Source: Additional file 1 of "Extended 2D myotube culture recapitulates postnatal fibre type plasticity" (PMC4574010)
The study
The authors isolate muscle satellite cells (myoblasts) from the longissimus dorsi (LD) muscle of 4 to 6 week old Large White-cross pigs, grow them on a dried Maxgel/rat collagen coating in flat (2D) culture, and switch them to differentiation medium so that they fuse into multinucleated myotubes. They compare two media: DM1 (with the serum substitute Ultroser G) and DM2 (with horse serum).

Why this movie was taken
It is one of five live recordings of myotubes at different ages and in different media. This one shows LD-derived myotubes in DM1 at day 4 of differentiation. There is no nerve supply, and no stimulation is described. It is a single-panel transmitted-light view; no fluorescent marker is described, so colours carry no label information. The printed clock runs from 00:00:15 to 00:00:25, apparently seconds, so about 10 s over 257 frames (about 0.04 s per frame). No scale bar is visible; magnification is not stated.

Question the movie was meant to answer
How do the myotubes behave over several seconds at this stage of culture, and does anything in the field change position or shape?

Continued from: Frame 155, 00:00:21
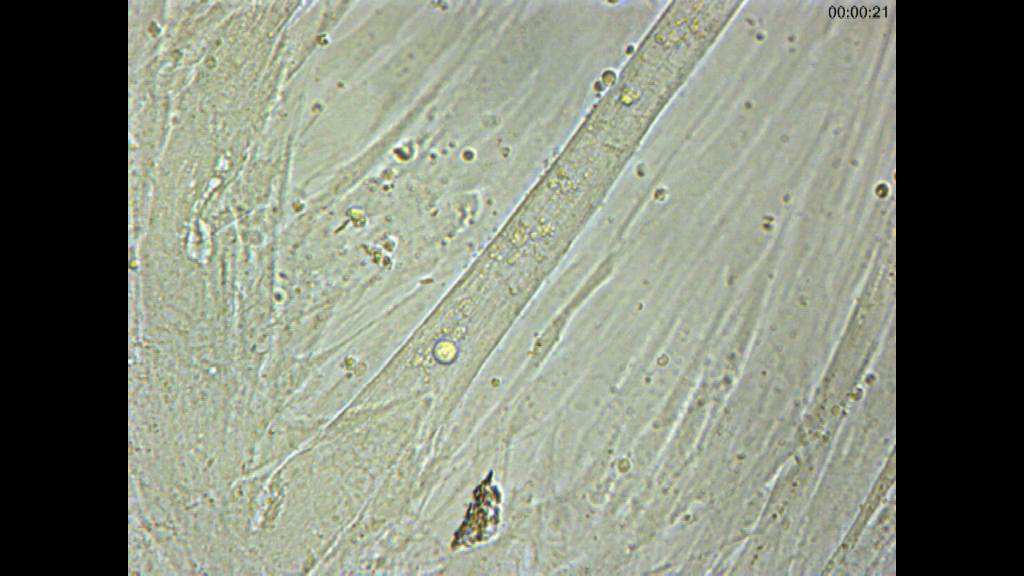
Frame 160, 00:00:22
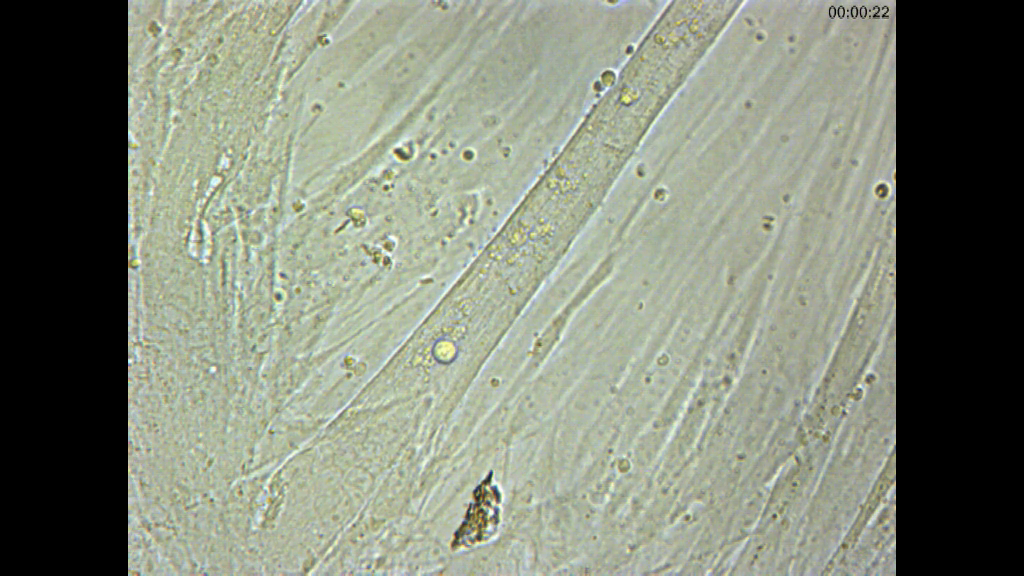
Both contractile units move in this fifth of a second. The granular sheet across the gap twitches: its pear-shaped fold narrows at mid-interval, the dark line along its neck sharpens, and the state holds to the close. This comes a little over a second after its last twitch, and the whole sheet slides with the fold, so contraction of a broad, flat cell within it is the likeliest cause. Calcium and myosin are not imaged.

The large myotube reaches its lengthened state at the same camera image as the sheet's onset, then shortens and thickens before the sheet has let go. The sheet's pull is therefore not made while the myotube rests. Matching onsets again allow weak electrical or mechanical coupling. Yet the myotube reverses while the sheet stays contracted, so the sheet cannot simply be dragging it, and the myotube keeps its own faster cycle.

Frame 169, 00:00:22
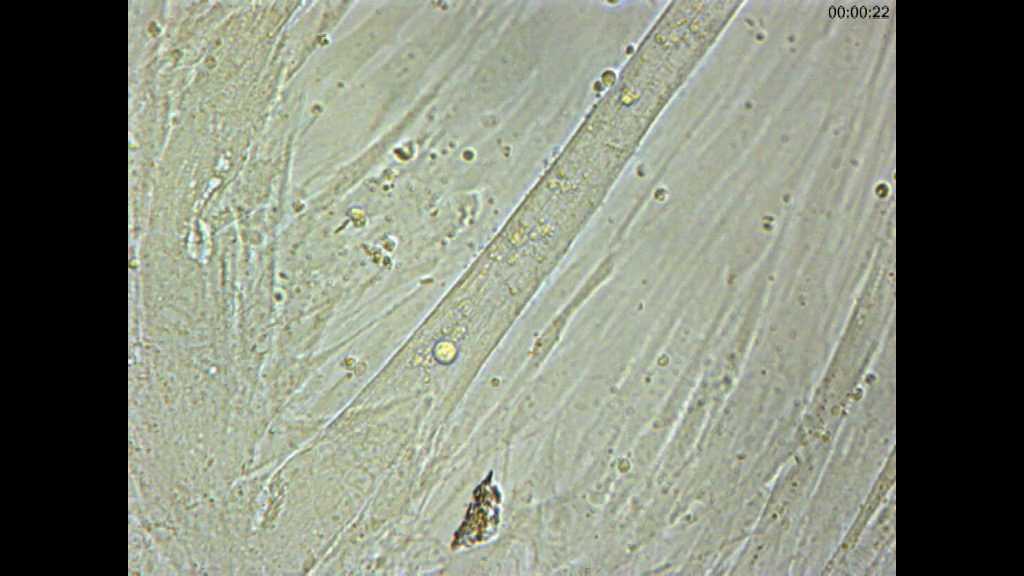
The granular sheet across the gap relaxes early in this third of a second. Its pear-shaped fold is still narrow for the first image or two, then broadens in steps and stays broad, so the contracted state lasts only about 0.2 s. The slowing return fits falling cytosolic calcium, detaching cross-bridges and elastic recoil, although calcium is not imaged.

The large myotube continues its own beat. It stays shortened while the sheet starts to relax, flicks into its lengthened state for a single camera image, and shortens again, this time less fully. Its granules therefore begin and end in nearly the same place although a complete cycle lies between. The myotube beats once during and after the sheet's relaxation, so the two cells are both active here and keep different time courses.

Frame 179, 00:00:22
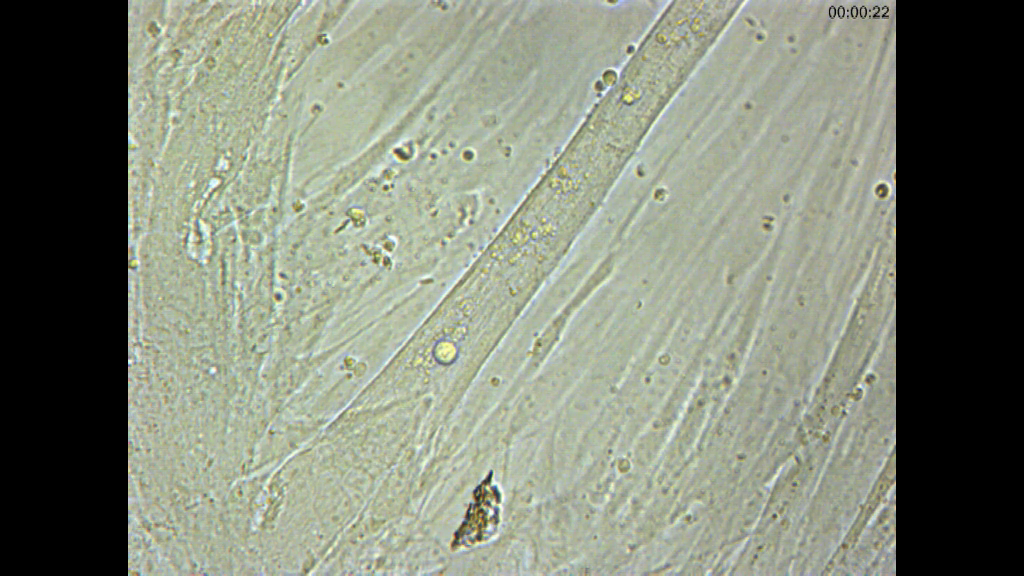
The myotube makes one complete beat and starts another in this 0.4 s. Its granules slide away from the flared lower end early on, return strongly as the middle stretch shortens and thickens, then slide out again at the close. The onset of the two outward movements lies close to 0.3 s apart, so the earlier pace continues unbroken. The surface bodies travel with the granules, and debris stuck to the layer stays put.

The granular sheet across the gap remains relaxed, its pear-shaped fold broad. A myotube cycle without a sheet response again favours two separately active cells. In nerve-free muscle cultures such activity can be generated by the myotube itself through voltage-gated channels and spontaneous receptor openings; which applies here is unknown, because neither voltage nor calcium is recorded.

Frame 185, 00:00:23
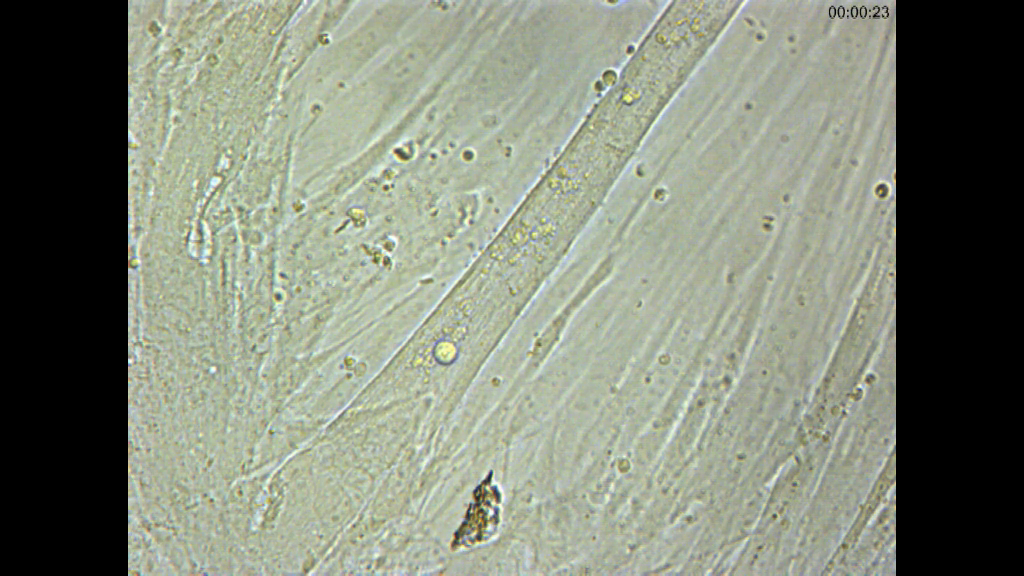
The myotube shortens and re-extends once while the granular sheet across the gap begins another twitch. In this quarter-second its granules slip back toward the flared lower end, hold there for about 0.1 s, then slide out again, so it starts and ends lengthened with a full shortening between. The thickening during the shortened phase again points to active force in this stretch, although pull from elsewhere is not excluded.

Close to the end the sheet draws its pear-shaped fold narrow and sharpens the dark line along its neck, about 1.1 s after its previous twitch. The onset falls as the myotube re-extends, as at several earlier twitches. Repeated matching raises the odds of weak coupling, perhaps through unfinished fusion or strain carried by the thin cells between. But many myotube beats have passed with no sheet twitch, so any coupling must be partial.

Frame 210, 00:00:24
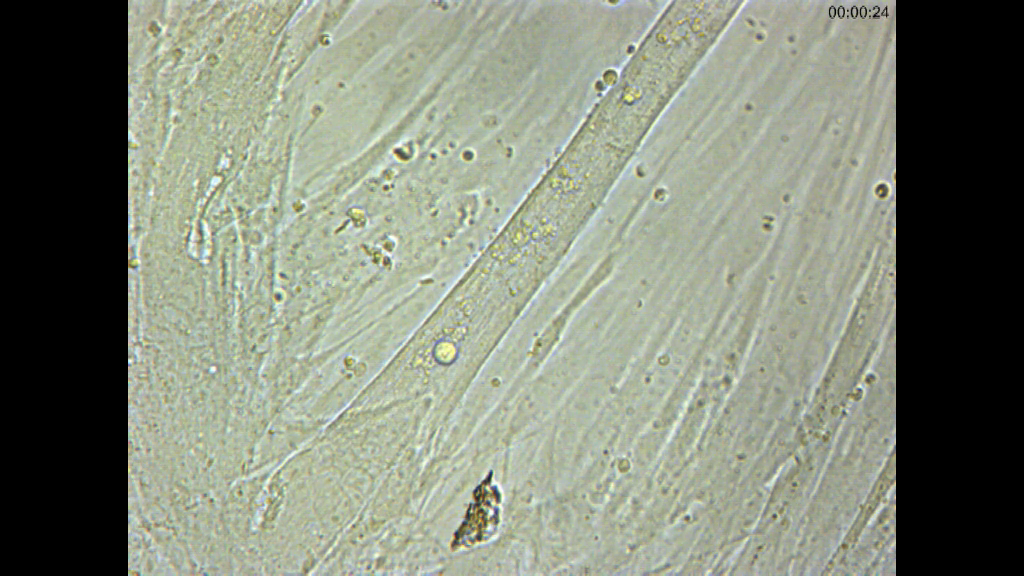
The myotube beats about three times in this second and is not under a steady pull. Its granules return toward the flared lower end, slide out and return again, and finish lengthened. The last excursions run a little farther out than before, so the middle stretch reaches a greater length at the outer turn. That drift could be slow elastic yielding, slipping adhesions or a change in contraction strength; the movie does not separate these.

The granular sheet across the gap relaxes within about 0.2 s of the start. It then stays quiet, its pear-shaped fold broad, for about two thirds of a second and begins a new twitch near the close. Its narrow state at both ends of the interval therefore belongs to two separate contractions, about a second apart. The myotube again makes several beats for one of the sheet's.

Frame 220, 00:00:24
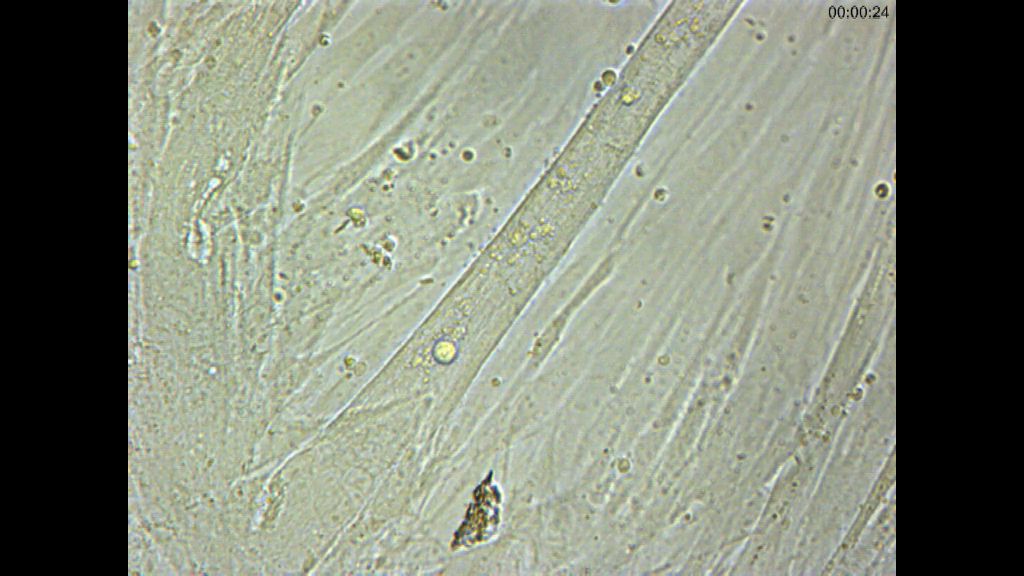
Both units relax or turn around early in this 0.4 s. The granular sheet across the gap ends a twitch of ordinary length: its pear-shaped fold is narrow for the first tenth of a second, then broadens quickly and stays broad. Contraction and recovery together last about a quarter of a second, a plausible time for one calcium transient and cross-bridge cycle in a muscle cell, though calcium is not imaged.

The large myotube shortens as the sheet lets go, lengthens fully again, and has begun to shorten once more by the close. Its near-halfway position at the end is a point within a beat and not a faint easing. The myotube's shortening coincides with the sheet's relaxation here, whereas it shortened before the sheet had let go of an earlier twitch. The two therefore do not act as one cell, even if they influence each other.

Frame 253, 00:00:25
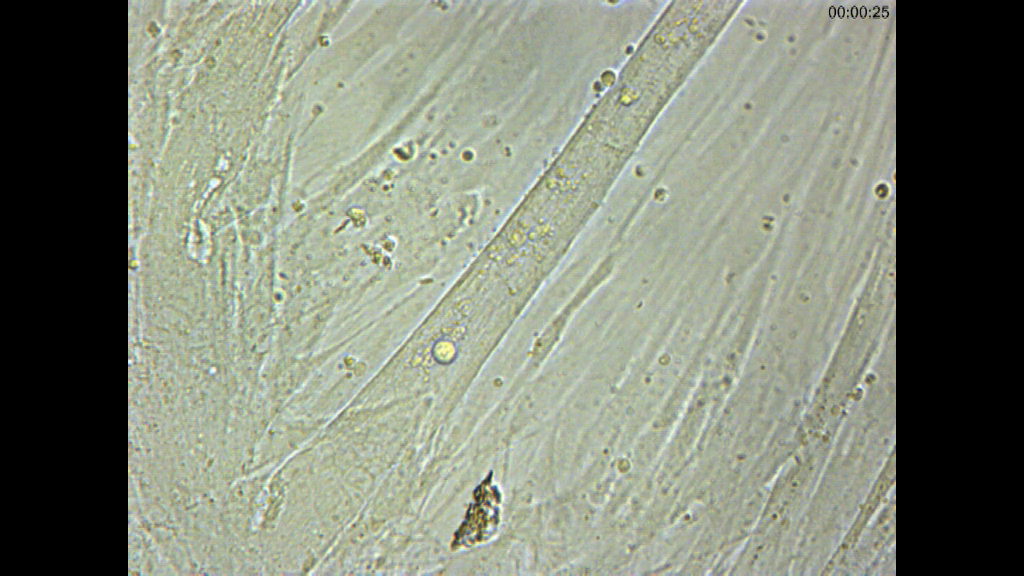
The myotube keeps beating through this 1.3 s, with about four cycles before it ends shortened. Its granules slide away from the flared lower end and return each time. One lengthened phase lasts about a quarter of a second, longer than most, and some returns are incomplete, so rhythm and size vary from beat to beat. The droplet has also crept slightly toward the flared end during the recording, which fits a slow yielding of this stretch beneath the faster beats.

The granular sheet across the gap makes one twitch midway, drawing its pear-shaped fold narrow for about 0.2 s and then relaxing, about a second after its last. Over the recording so far, the myotube beats roughly three to four times per second and the sheet about once per second. Persistent, reversible cycling at two rates fits spontaneous contraction without nerves. Calcium, voltage and the exact force-producing segments remain unseen.

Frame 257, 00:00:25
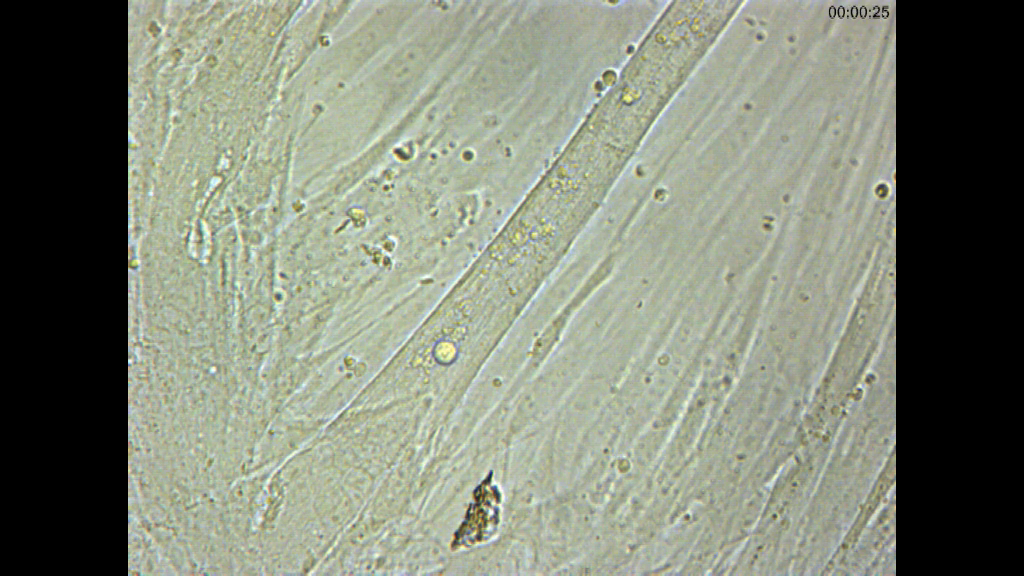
The myotube starts yet another beat as the recording ends, so its activity is continuous up to the last image. Its granules and surface bodies slide together away from the flared lower end, partly sideways, by somewhat less than in the larger beats, while the cytoplasm below the droplet moves the other way. The middle stretch lengthens and narrows, which fits re-extension after shortening or stretching by the segments on either side; neither calcium nor force is imaged.

The granular sheet across the gap begins a twitch at the same camera image, its pear-shaped fold partly narrowed and the dark line along its neck returning. It is slightly early, about 0.8 s after the last. The shared onset repeats a pattern seen at several earlier twitches and favours weak coupling, electrical or mechanical, without proving it, because the fast myotube is often near a turn anyway. The movie stops before either movement is complete.

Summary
By day 4 in DM1, fused myoblasts have formed a wide myotube that beats continuously without nerves. About three to four times per second its upper and middle granules slide a distance of about 3% of the cell's width away from the flared lower end and back. The cytoplasm below the droplet moves the opposite way, so the middle stretch alternately lengthens by about 1% and narrows by about 2%, then shortens and thickens. Across a gap of thin cells, a broad granular sheet, probably a flat second myotube, twitches about once per second. Its pear-shaped fold narrows abruptly for about 0.2 s and then relaxes. Calcium release, cross-bridge cycling and SERCA re-uptake could act this fast, but calcium, voltage and force are not imaged. Debris stuck to the layer stays still.

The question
Yes: two regions change position and shape repeatedly over the 10 s. The large myotube beats roughly every 0.3 s with no long rest, varying in size and slightly in timing. The sheet contracts every 0.8 to 1.2 s. Movements are similar in size in both. Spontaneous contraction is the likeliest explanation, because migration and growth are too slow and stage movement would shift everything. The camera supplies only about ten new images per second, so the shape of each myotube beat, and possibly a still faster rhythm, is not resolved.

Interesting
First, two rates side by side, three or four myotube beats per sheet twitch, suggest separate pacemakers. Yet most sheet twitches begin as the myotube lengthens. Confidence is high for two rates, low for coupling. In nerve-free rat cultures, myotubes were electrically interconnected from days 3 to 4 (PMC5095645). Faster imaging of calcium or voltage in both cells, with gap-junction block, would test this.

Second, the middle stretch thickens as it shortens, so it is probably the active zone while the granules move toward the flared end. Contraction of the segments on either side, stretching it, remains possible. Confidence is moderate for shortening with thickening, low to moderate for its cause. Whole-cell strain mapping with calcium imaging and α-actinin staining would locate the active segment.

Third, the droplet creeps slightly toward the flared end over the recording, and late in the recording the upper granules shift a little the other way, so the stretch between slowly lengthens beneath the beats. Elastic yielding, adhesion slippage or a change in contraction strength could explain it. Confidence is moderate for the creep, low for its cause. Longer tracking with blebbistatin, which blocks myosin, and traction measurements would separate these.

